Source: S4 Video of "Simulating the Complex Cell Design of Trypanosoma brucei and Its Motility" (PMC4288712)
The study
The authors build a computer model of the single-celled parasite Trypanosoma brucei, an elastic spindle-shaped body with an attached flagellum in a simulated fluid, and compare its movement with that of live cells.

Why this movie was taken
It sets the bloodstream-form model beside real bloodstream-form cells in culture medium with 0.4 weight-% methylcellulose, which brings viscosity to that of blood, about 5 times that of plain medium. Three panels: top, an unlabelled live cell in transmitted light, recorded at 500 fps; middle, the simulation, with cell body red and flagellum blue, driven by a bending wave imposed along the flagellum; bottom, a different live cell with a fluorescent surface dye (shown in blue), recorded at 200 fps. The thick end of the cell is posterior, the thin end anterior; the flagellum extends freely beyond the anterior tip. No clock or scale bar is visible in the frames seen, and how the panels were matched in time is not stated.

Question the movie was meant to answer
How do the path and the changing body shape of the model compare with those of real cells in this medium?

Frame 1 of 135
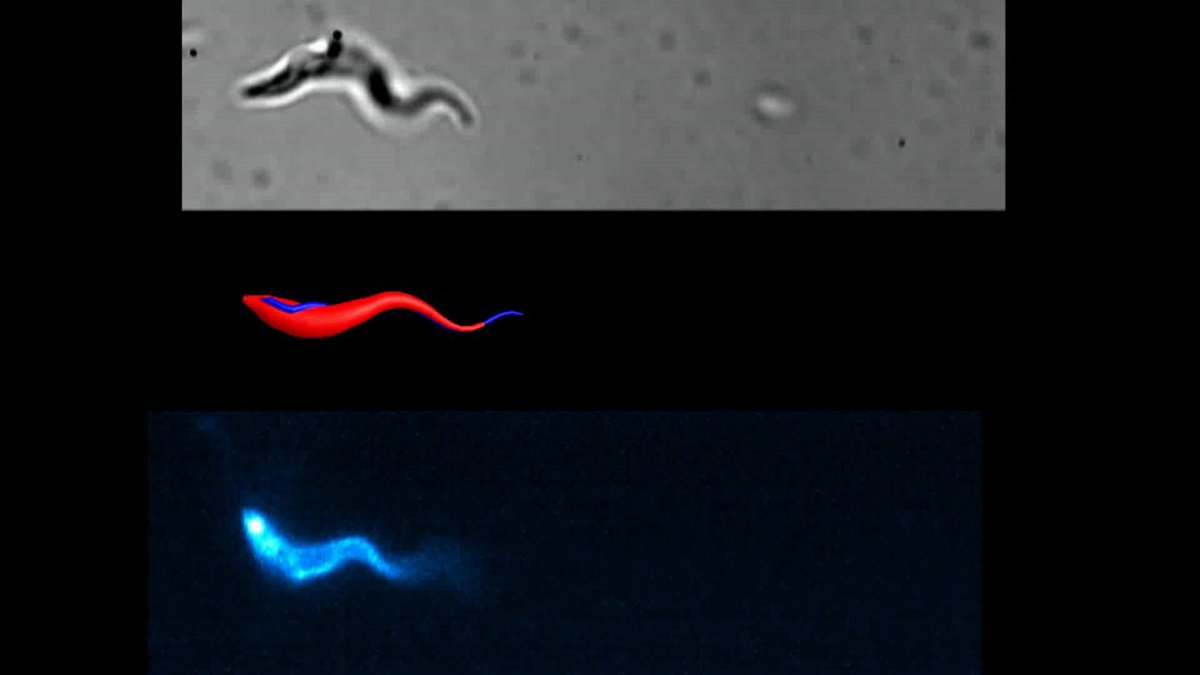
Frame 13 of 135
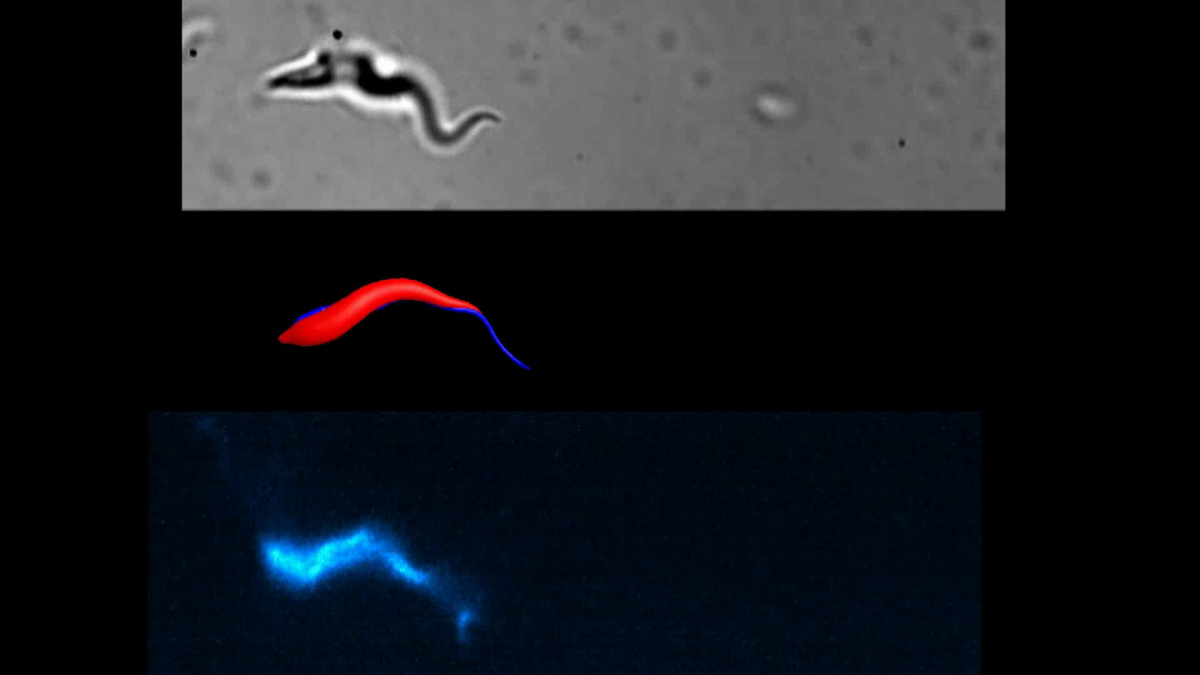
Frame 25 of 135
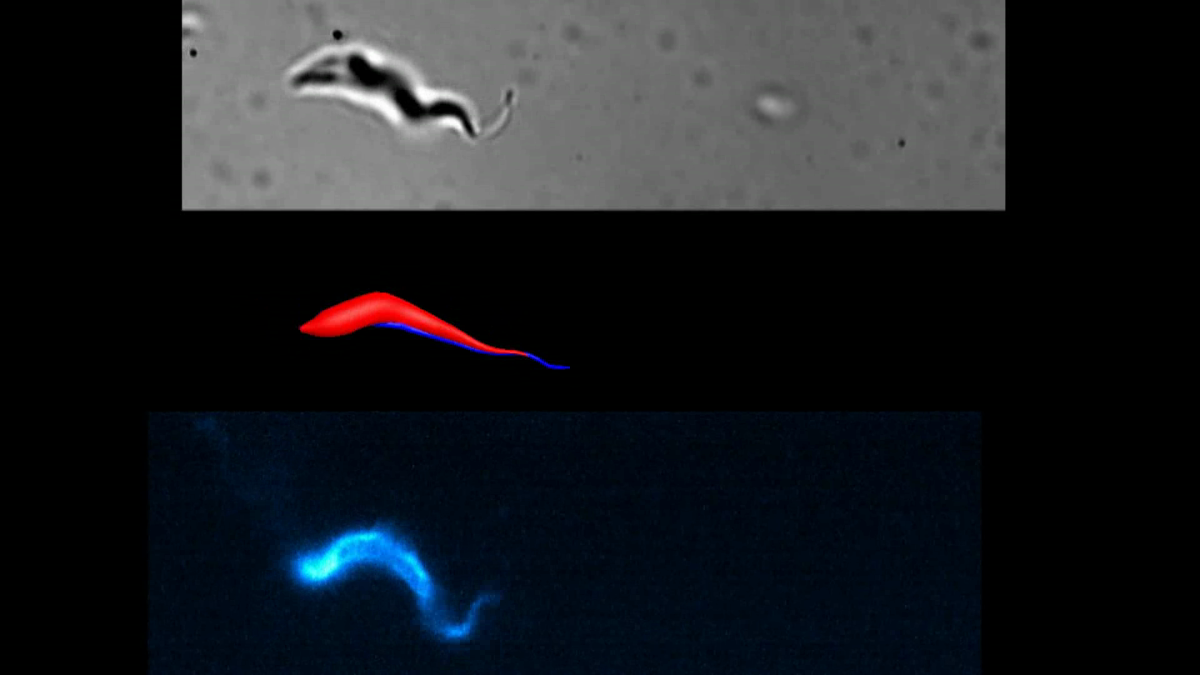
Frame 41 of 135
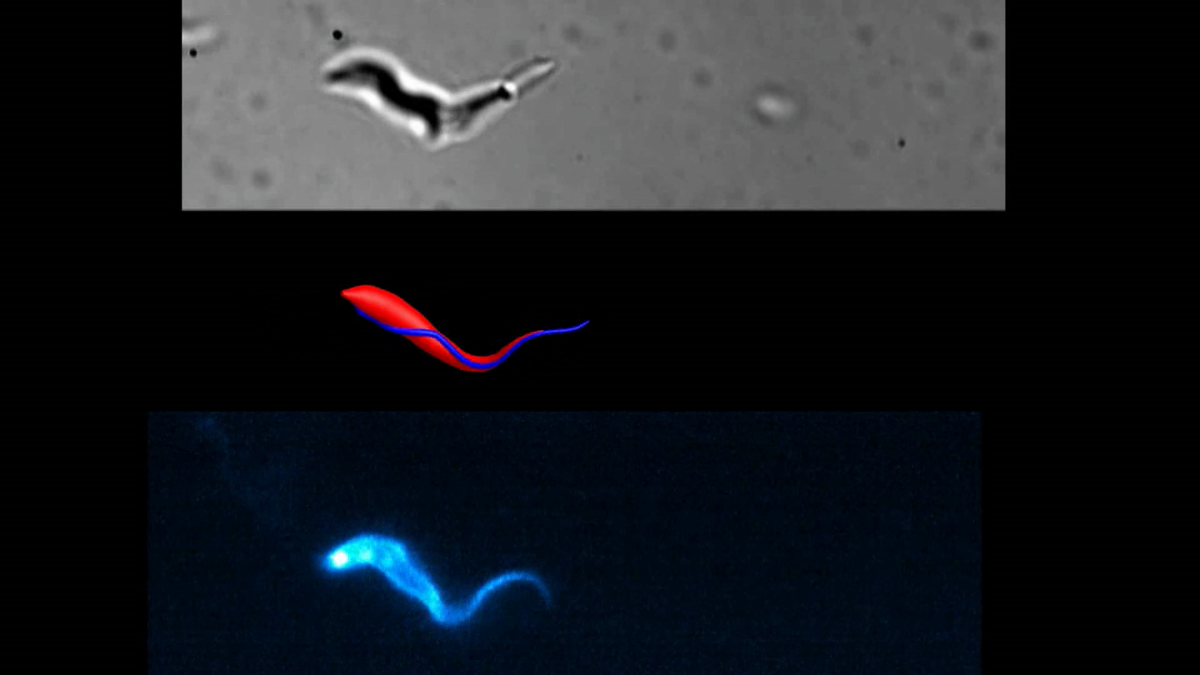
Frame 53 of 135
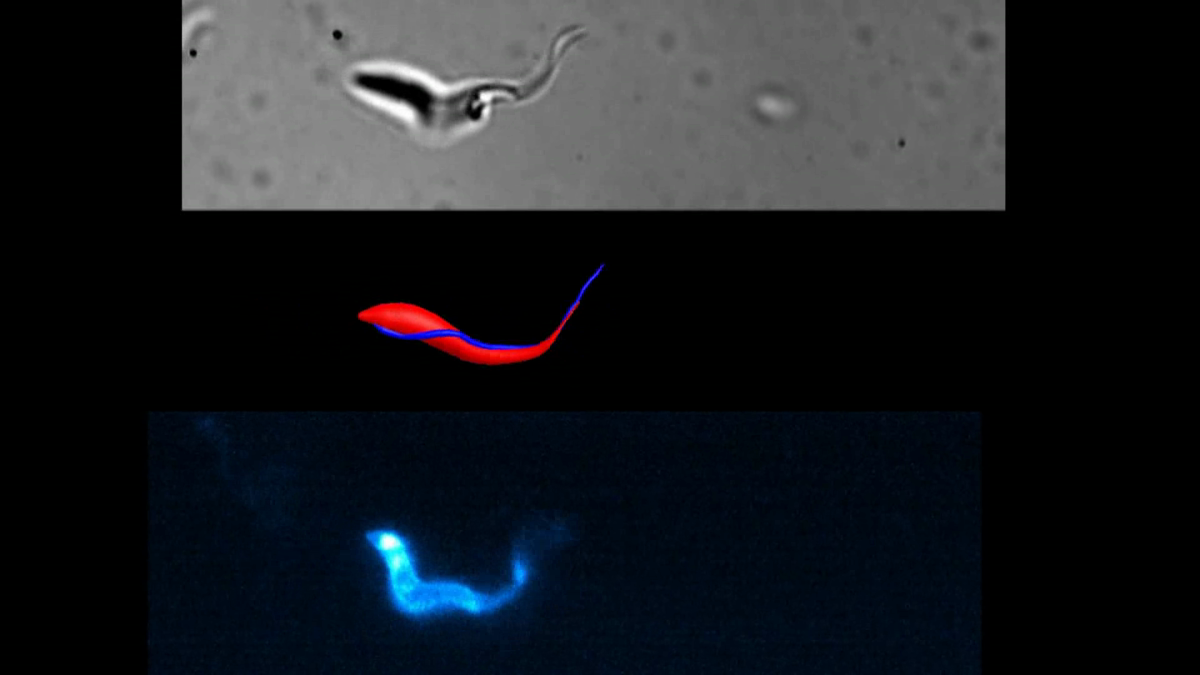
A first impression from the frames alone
The model loses forward travel and roll by a similar factor, so its advance per turn resembles the dyed cell's although it needs about twice the beats. Seen: the model repeats its flagellum course after about 67 frames (about 10 beats) and gains about 0.45 cell lengths per repeat. The dyed cell repeats its pose after about 67 frames (5-6 beats) and gains about 0.5-0.55. The unlabelled cell repeats after about 109 frames (about 7 beats) and gains about 0.85. Per beat, the model makes about half the dyed cell's travel and, if each pose repeat is one turn, about half its roll. Established: at low Reynolds number, small-amplitude waves yield propulsion and net rotation that grow roughly with amplitude squared. Inference: too little wave curvature could reduce thrust and torque together, preserving the path's geometry but not its efficiency per beat. A path comparison alone would then hide the mismatch. The unlabelled cell goes further per turn than either, so live cells may vary widely.

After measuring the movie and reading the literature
Model parasite lags more in travel than roll
In this video the simulated parasite moves less far per body turn than both live cells shown (2 of 2), so the suggested equal loss of travel and roll, with twice the beats, is not supported.

Tests that could not be run come first. Roll was not measured directly in the dyed cell, this model's amplitude could not be varied, and only two live cells are shown.

The first reader proposed that the simulated trypanosome loses travel and roll by a similar factor, so its advance per turn resembles the dyed cell's although it needs twice the beats.

The turns are real but partly misread. The model's flagellum course repeats after about 68 frames, with unequal turns of about 63 and 73. The dyed cell repeats its pose after 76 frames, not 67. At 5 ms per frame, matched to Fig 2, that is 2.6 per second, inside the published 2.8 +/- 0.4 Hz. The unlabelled cell takes 110 frames, seen once.

Beat counting is the weak step. A flat beat on a rolling body seems to reverse twice a turn, so crests bunch and spread. I fitted the pair of lines such a beat must produce. On S3's model this gave 8.0 per turn against the paper's 8.2. In S4 it gave 8.8 for the model, 7 to 8 for the dyed cell (6 is weaker but possible) and 6.8 for the unlabelled cell. Fits were modest, with secondary peaks.

Advance per turn is 0.37-0.43 cell lengths in the model (0.48 if its turn is 76 frames), 0.62 in the dyed cell and about 0.85 in the unlabelled one. The model is lower than 2 of 2 live cells. Equal loss of travel and roll would require equal advance per turn, whatever the beat count; the model/dyed ratio is about 0.6-0.77. With 7 to 8 dyed beats, the model keeps 50-60% of the travel per beat and 80-90% of the roll.

The proposed cause fares badly but is untested in this model. Its projected beat curvature is lower than both live cells', which favours the first reader. Against it, the model's advance per turn varies nearly twofold between S2, S3 and S4, and in a different T. brucei model velocity and roll respond unequally to amplitude and body stiffness.

The likeliest reading is ordinary: roll was a tuning target, so it agrees better than travel. S2's 12.4 beats per turn shows that not every model movie is so matched. Cell variation or methylcellulose grip may add to the gap; neither is tested. The paper already plots speed and beats per turn in Fig 3. Only these movie-specific numbers are left as new.

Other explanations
(1) Joint amplitude scaling (first reader): about 10%. For: beat-band projected curvature is lower in the model (3.25 against 4.86 dyed, 5.74 unlabelled, rms times length); if the dyed cell makes six beats a turn and the model's turn is 76 frames the two losses come closer. Against: advance per turn differs by about 0.6-0.77; S2 and S3 models have slightly higher curvature (3.6, 3.5) but smaller travel per turn; in a different T. brucei model, raising amplitude reaches the experimental velocity at 0.08 while roll needs almost twice that, and body stiffness changes roll about tenfold but velocity about 20%. 
(2) Ordinary cell-to-cell variation only, with no systematic model shortfall: about 20%. For: the two live cells differ about 1.35-fold in advance per turn; only two cells. Against: the model is below both. 
(3) Presentation, such as rescaling, retiming or moving the rendered model: about 10%. For: held frames in the top panel; the S4 model travels about twice as far per turn as S2 and S3. Against: that shift would favour the model, yet it still lags. 
A possible cause inside the best explanation, not a separate share: methylcellulose grip on live cells that a purely viscous model lacks. Untested here.

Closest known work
Nearest: PMC12136433 (opened): a different T. brucei model that maps velocity and roll against amplitude, sperm number and body stiffness and compares both with live cells. This is the kind of sweep the first reader proposed; velocity and roll respond differently. It differs in model and cells. 
PMC3499580 (opened by passages): live cells, 18.3 +/- 2.5 Hz beat, 2.8 +/- 0.4 Hz roll, 8 +/- 2 beats per turn, one example repeating after six beats, one cell going 9.2 um in 6.5 beats. Same quantities in live cells, no such model comparison in those passages. 
PMC5308837 and PMC4752354: search listing only, not opened. 
Left as new: only the S4 numbers themselves (advance per turn in one model cell and two live cells).

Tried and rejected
Crest counting at one point on the body: projection flips add or remove half a beat. Single dominant period (7.0 model, 12.6 dyed): one line of a modulated signal; reading it as the beat gives the apparent 10 against 6. Single-frame best-match poses were scattered and not used. First segmentations of the unlabelled cell lost its posterior end; replaced by a local-variance mask. Checks gave no result. S1 and S5-S9 not opened: static shapes, other behaviours or other forms.

